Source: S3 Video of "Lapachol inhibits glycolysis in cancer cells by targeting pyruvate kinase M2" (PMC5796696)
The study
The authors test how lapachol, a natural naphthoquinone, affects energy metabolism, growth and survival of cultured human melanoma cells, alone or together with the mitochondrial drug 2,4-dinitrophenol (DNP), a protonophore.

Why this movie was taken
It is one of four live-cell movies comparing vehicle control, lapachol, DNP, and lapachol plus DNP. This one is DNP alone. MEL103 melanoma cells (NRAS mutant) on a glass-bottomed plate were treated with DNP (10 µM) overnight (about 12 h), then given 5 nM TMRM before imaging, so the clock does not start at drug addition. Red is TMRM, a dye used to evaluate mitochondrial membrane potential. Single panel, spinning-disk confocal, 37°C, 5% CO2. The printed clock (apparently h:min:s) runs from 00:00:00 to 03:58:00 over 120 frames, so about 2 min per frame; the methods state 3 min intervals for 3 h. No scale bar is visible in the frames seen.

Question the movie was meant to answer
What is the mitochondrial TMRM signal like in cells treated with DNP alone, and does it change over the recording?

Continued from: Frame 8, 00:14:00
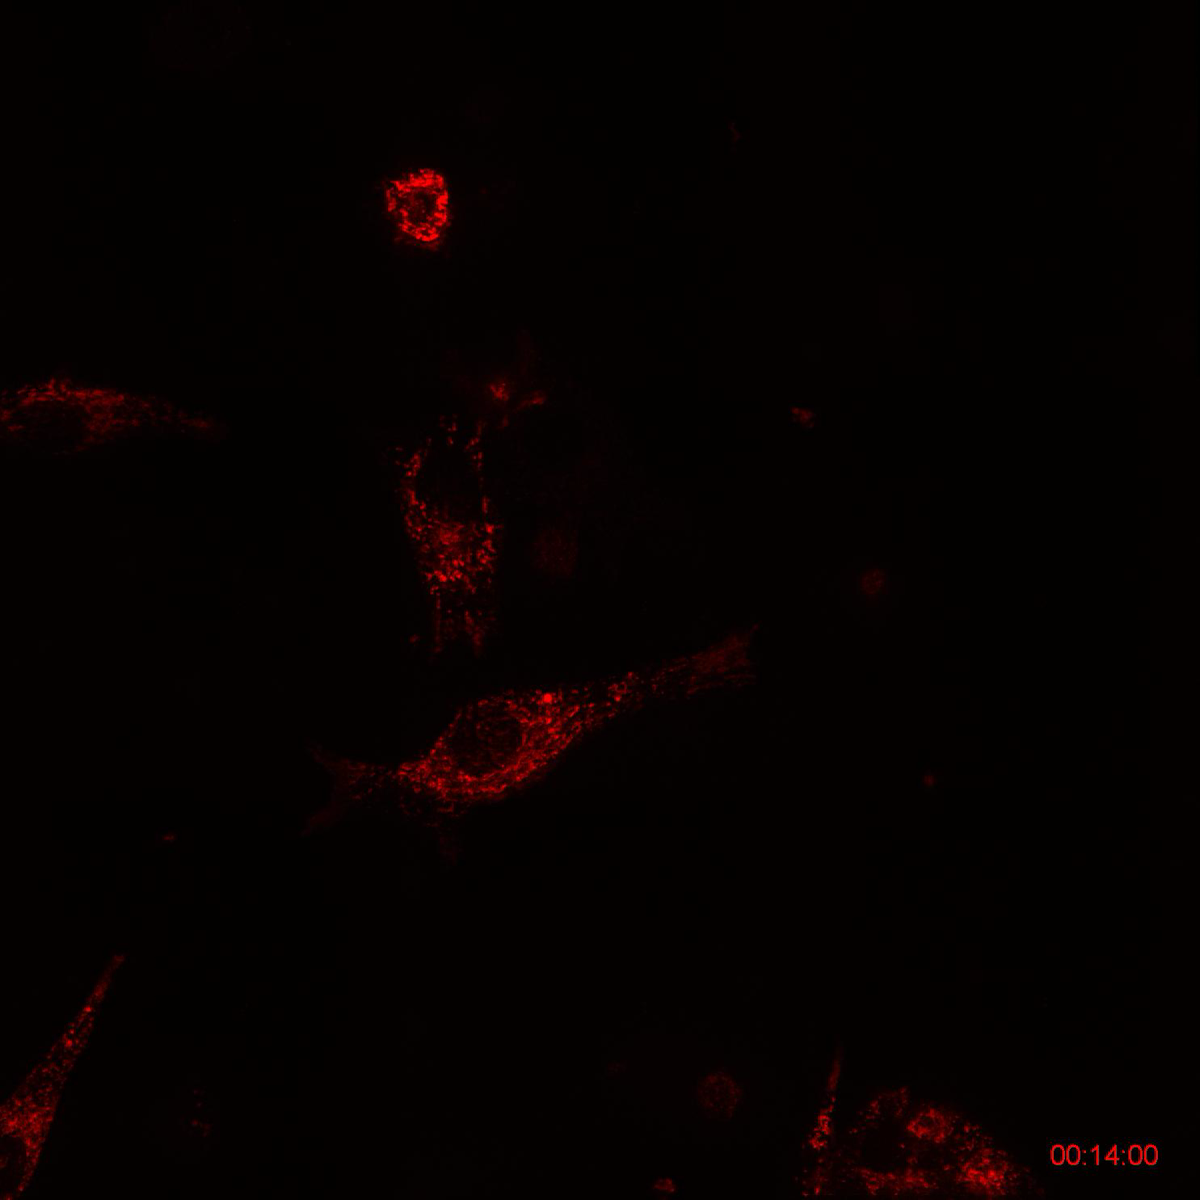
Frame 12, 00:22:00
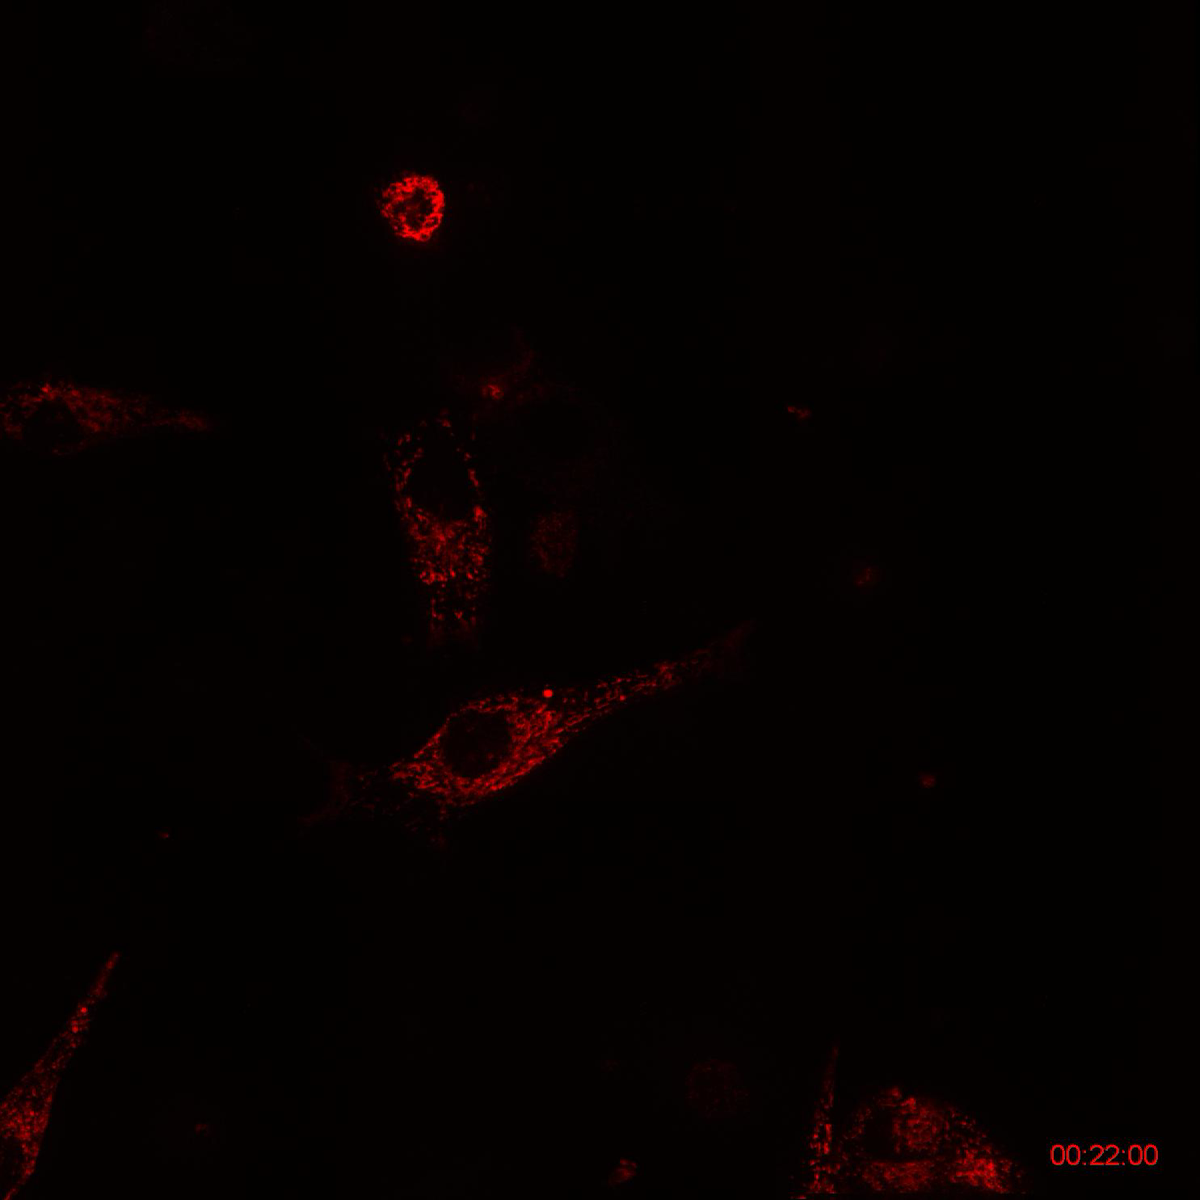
The well-labelled cells keep their mitochondria polarised through 22 minutes: TMRM remains in discrete organelles, with no stepwise loss. Their brightest mitochondria have, however, faded slightly, to about 80–95% of the starting signal, which focus, bleaching or a small fall in potential could each explain. The spindle cell's fan-shaped ends fade over successive frames while its nucleus becomes a clear dark oval again. This supports a focus change, now back up through the cell body, rather than extension and retraction.

The rounded cell has gone from angular to nearly circular, with a slightly more compact ring. Its cortex may be rounding up, as before mitosis or on loosening from the glass, but a higher section could contribute; it has not divided. Small loops in its ring could be overlapping tubules or globular mitochondria; ring-like images after a strong uncoupler prove elsewhere to be mostly indented spheroids rather than true rings (PMC5762872).

In the broader cell, mitochondria stay crowded on one side of the nucleus throughout, probably around the microtubule-organising centre. This polarity persists despite the focus changes, while individual organelles shift.

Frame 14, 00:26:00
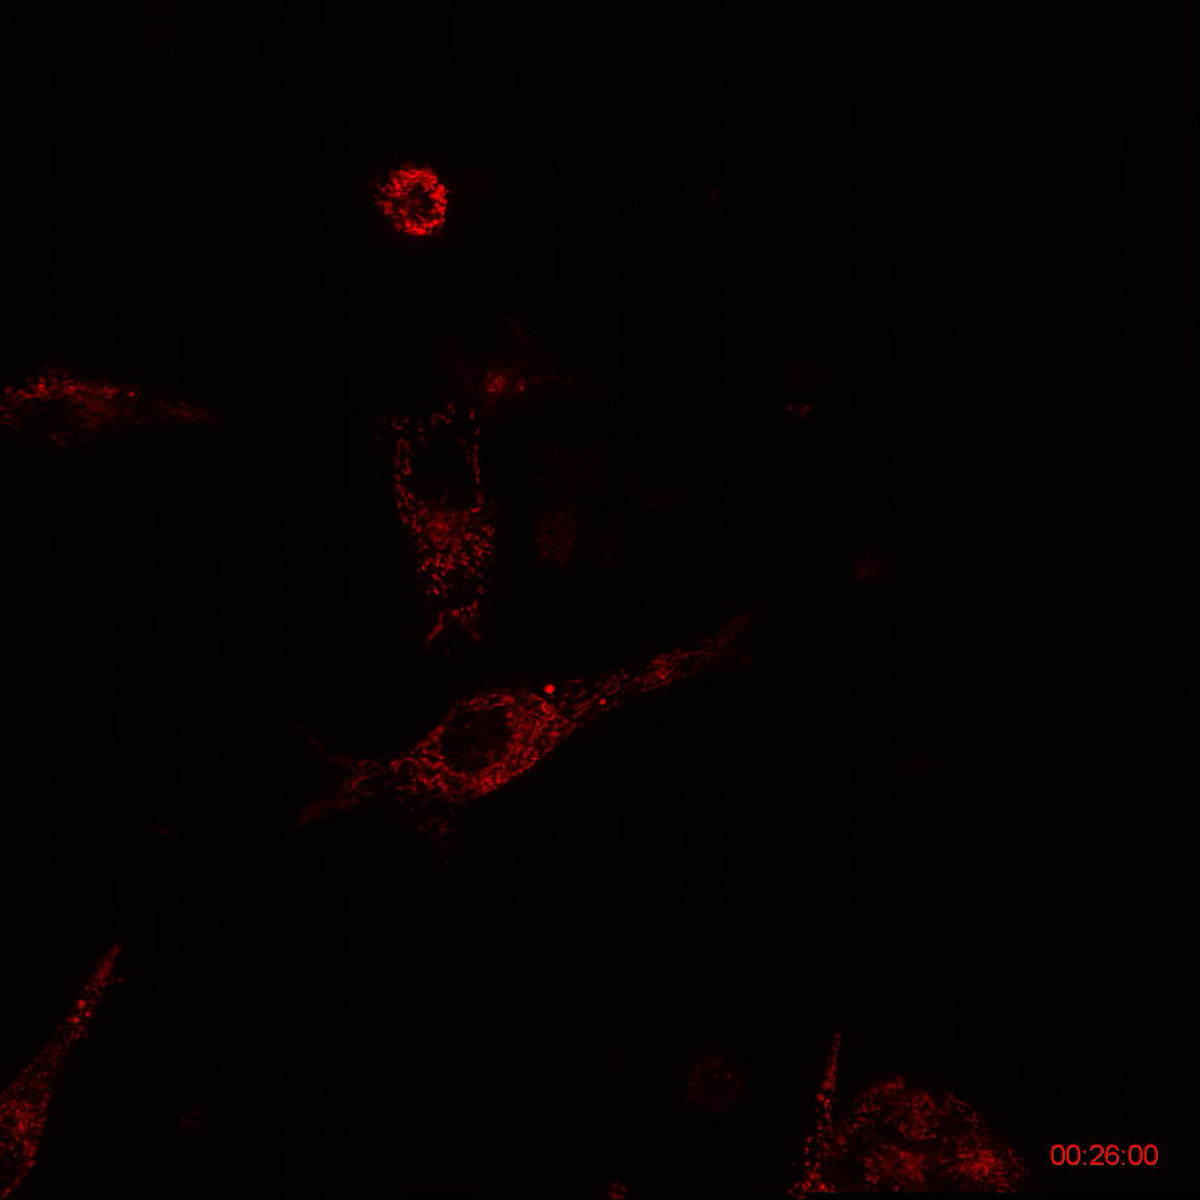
The mitochondria stay polarised through 26 minutes in the well-labelled cells: TMRM remains in discrete organelles, although their gradual dimming continues, to roughly three quarters to nine tenths of the starting signal. The spindle cell's fan-shaped ends return as its nucleus blurs, and mitochondria now cross the nuclear area of the cell at the left edge. As at 14 minutes, this coordinated change points to a section nearer the glass, not renewed spreading.

In that lower plane, the broader cell's trailing mitochondria form two diverging strands, one visible first and both by the end. They probably follow microtubules into a forked tail, although focus may simply have revealed them.

The rounded cell is slightly wider, with a patchier ring, so its earlier compaction did not continue. A few short mitochondrial strands now stick out beyond one side of the ring. This weakens the case for progressive mitotic rounding; it has not divided. A large TMRM-bright sphere stays at the spindle cell's edge throughout; it could be a swollen mitochondrion or an attached particle, and its persistence alone cannot decide.

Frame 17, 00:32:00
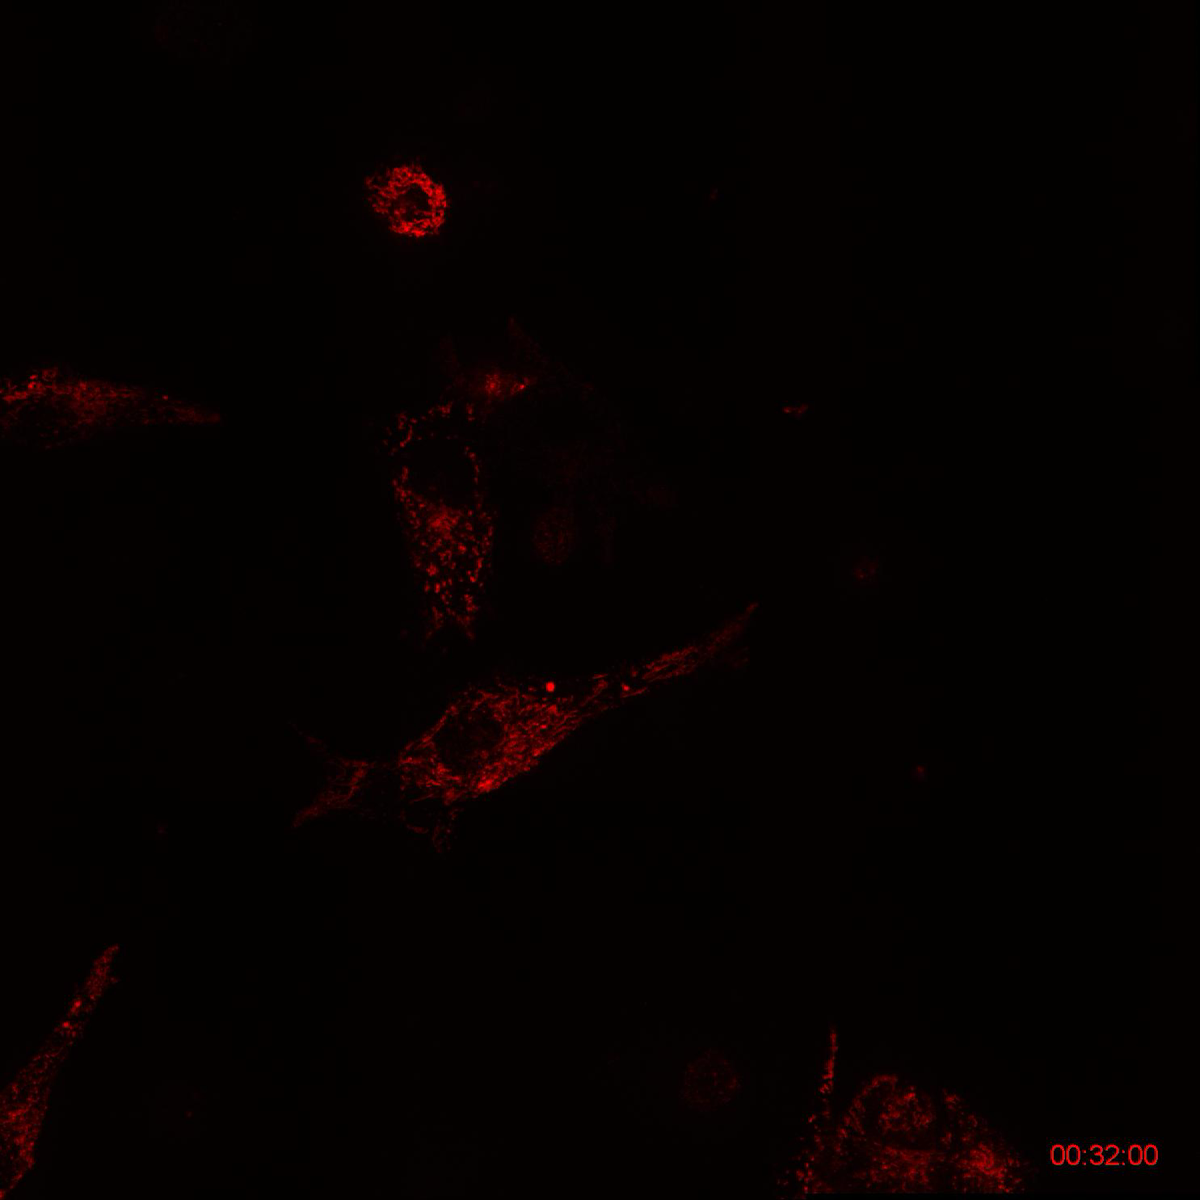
The well-labelled cells keep their mitochondria polarised through 32 minutes, still concentrating TMRM in discrete organelles, but their signal has fallen further, to about 60–80% of the start. The spindle cell's nuclear gap fills with small mitochondria, then reopens, while its fan-shaped ends brighten and fade. This again fits a section dipping toward the glass and partly returning, which may account for part of the dimming. The broader cell's forked tail brightens and dims in the same cycle, so focus probably explains its appearance better than growth.

The spindle cell's long process holds parallel mitochondrial threads, probably aligned with microtubules. A small TMRM-bright spot there appears farther from the body, relative to the bright sphere, after the first two minutes, then barely advances. It may be a mitochondrion transported outward, although another organelle could have come into focus.

The rounded cell now extends mitochondria beyond one side of its ring, around a clearer dark interior. It may be starting to spread there, but the shifting section keeps this uncertain; it has not divided.

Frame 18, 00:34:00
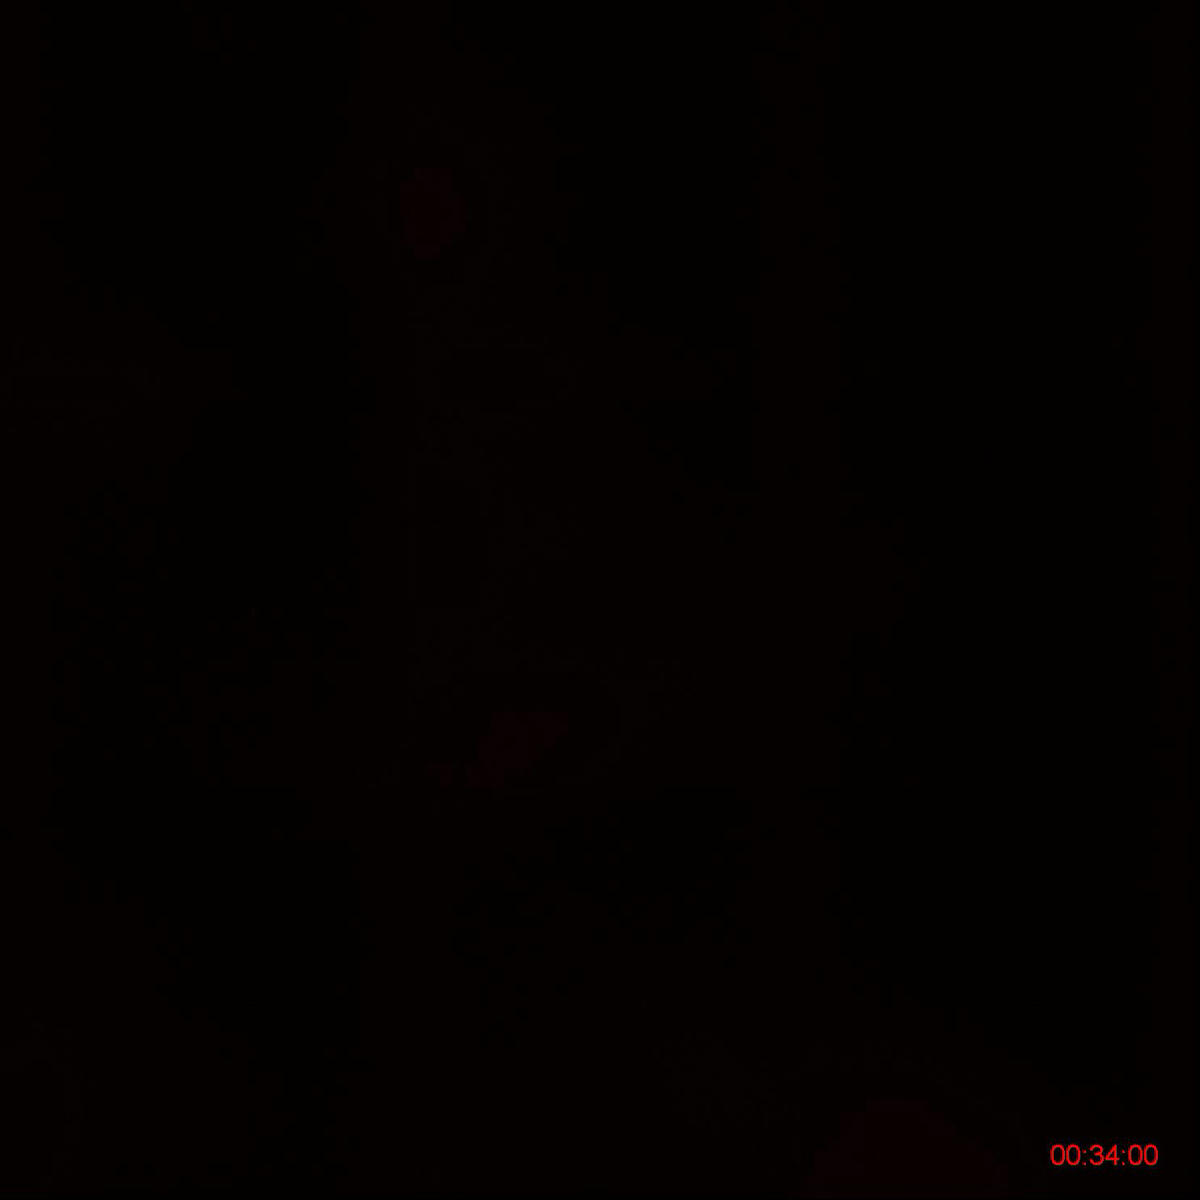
The cells' mitochondrial potential cannot be read in this frame: TMRM nearly disappears from every cell in one two-minute step, leaving only featureless smudges, clearest near the rounded cell, the spindle cell body and the large cell at the lower edge, and fainter ones near other cells. The most probable cause is a jump in focus away from the cells. The cells that had been labelled until now all lose their sharp signal together, the brightest or thickest leave blurred traces, and even the TMRM-bright sphere and the sharp outlines of the faint round bodies vanish. The two clearest smudges are also displaced in the same direction, as a stage or focus disturbance could cause. The lapachol recording goes blank at the same clock time, with similar large blurs, so a disturbance of the microscope shared between recordings is likely.

A true collapse, with DNP's proton leak suddenly outrunning respiration, would release TMRM into the cytosol and then out of the cell. It could dim cells within minutes, but such synchrony after about 12 h of exposure would be surprising without a new trigger. This frame alone does not exclude it. Return of sharp, polarised mitochondria would settle the matter in favour of focus.

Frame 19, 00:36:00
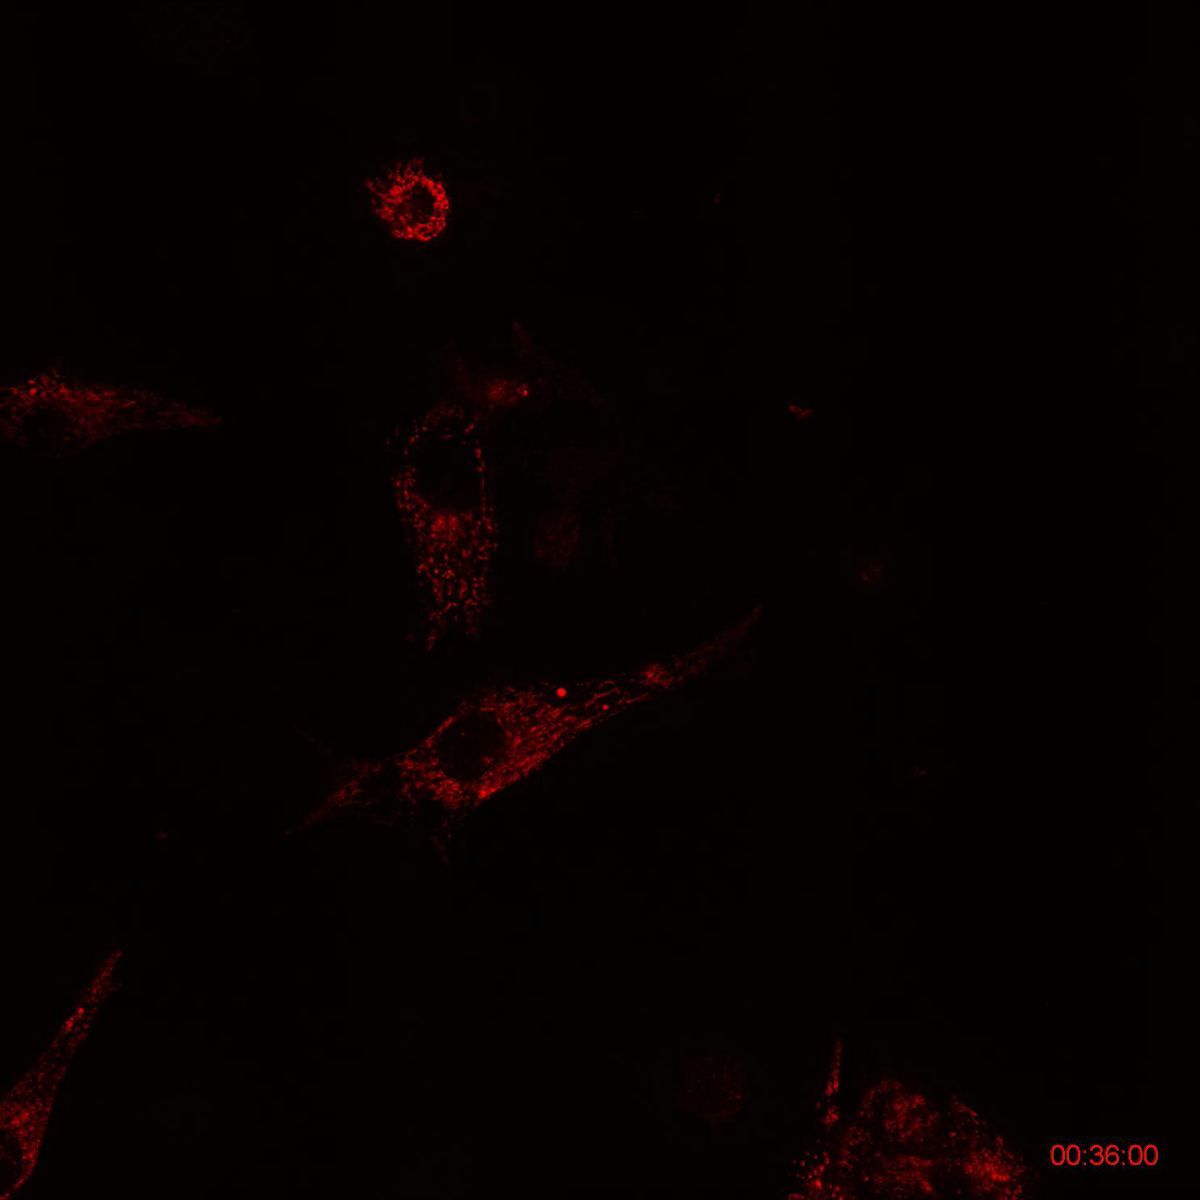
The cells had not lost their mitochondrial potential: within two minutes, sharp, TMRM-loaded mitochondria are back in all the well-labelled cells, including the rounded one, at close to the brightness they had at 32 minutes. The blank frame was therefore almost certainly a focus jump. After a real collapse, the respiratory chain would have to rebuild the voltage and the cells would have to take the dye up again from only 5 nM outside, which would be unlikely to restore the same level so soon. The familiar layouts also return, including the TMRM-bright sphere beside the spindle cell and the pale cell beside the broader one.

The broader cell's mitochondria are mostly separate dots and short rods, crowded on the same side of its nucleus, which keeps fragmentation possible but unproven.

The rounded cell again sends short mitochondrial strands beyond one side of its ring, around a dark interior. Their persistence across the focus jump modestly supports local spreading, with mitochondria probably following microtubules outward, and weighs against mitotic rounding. A different section could still exaggerate it.

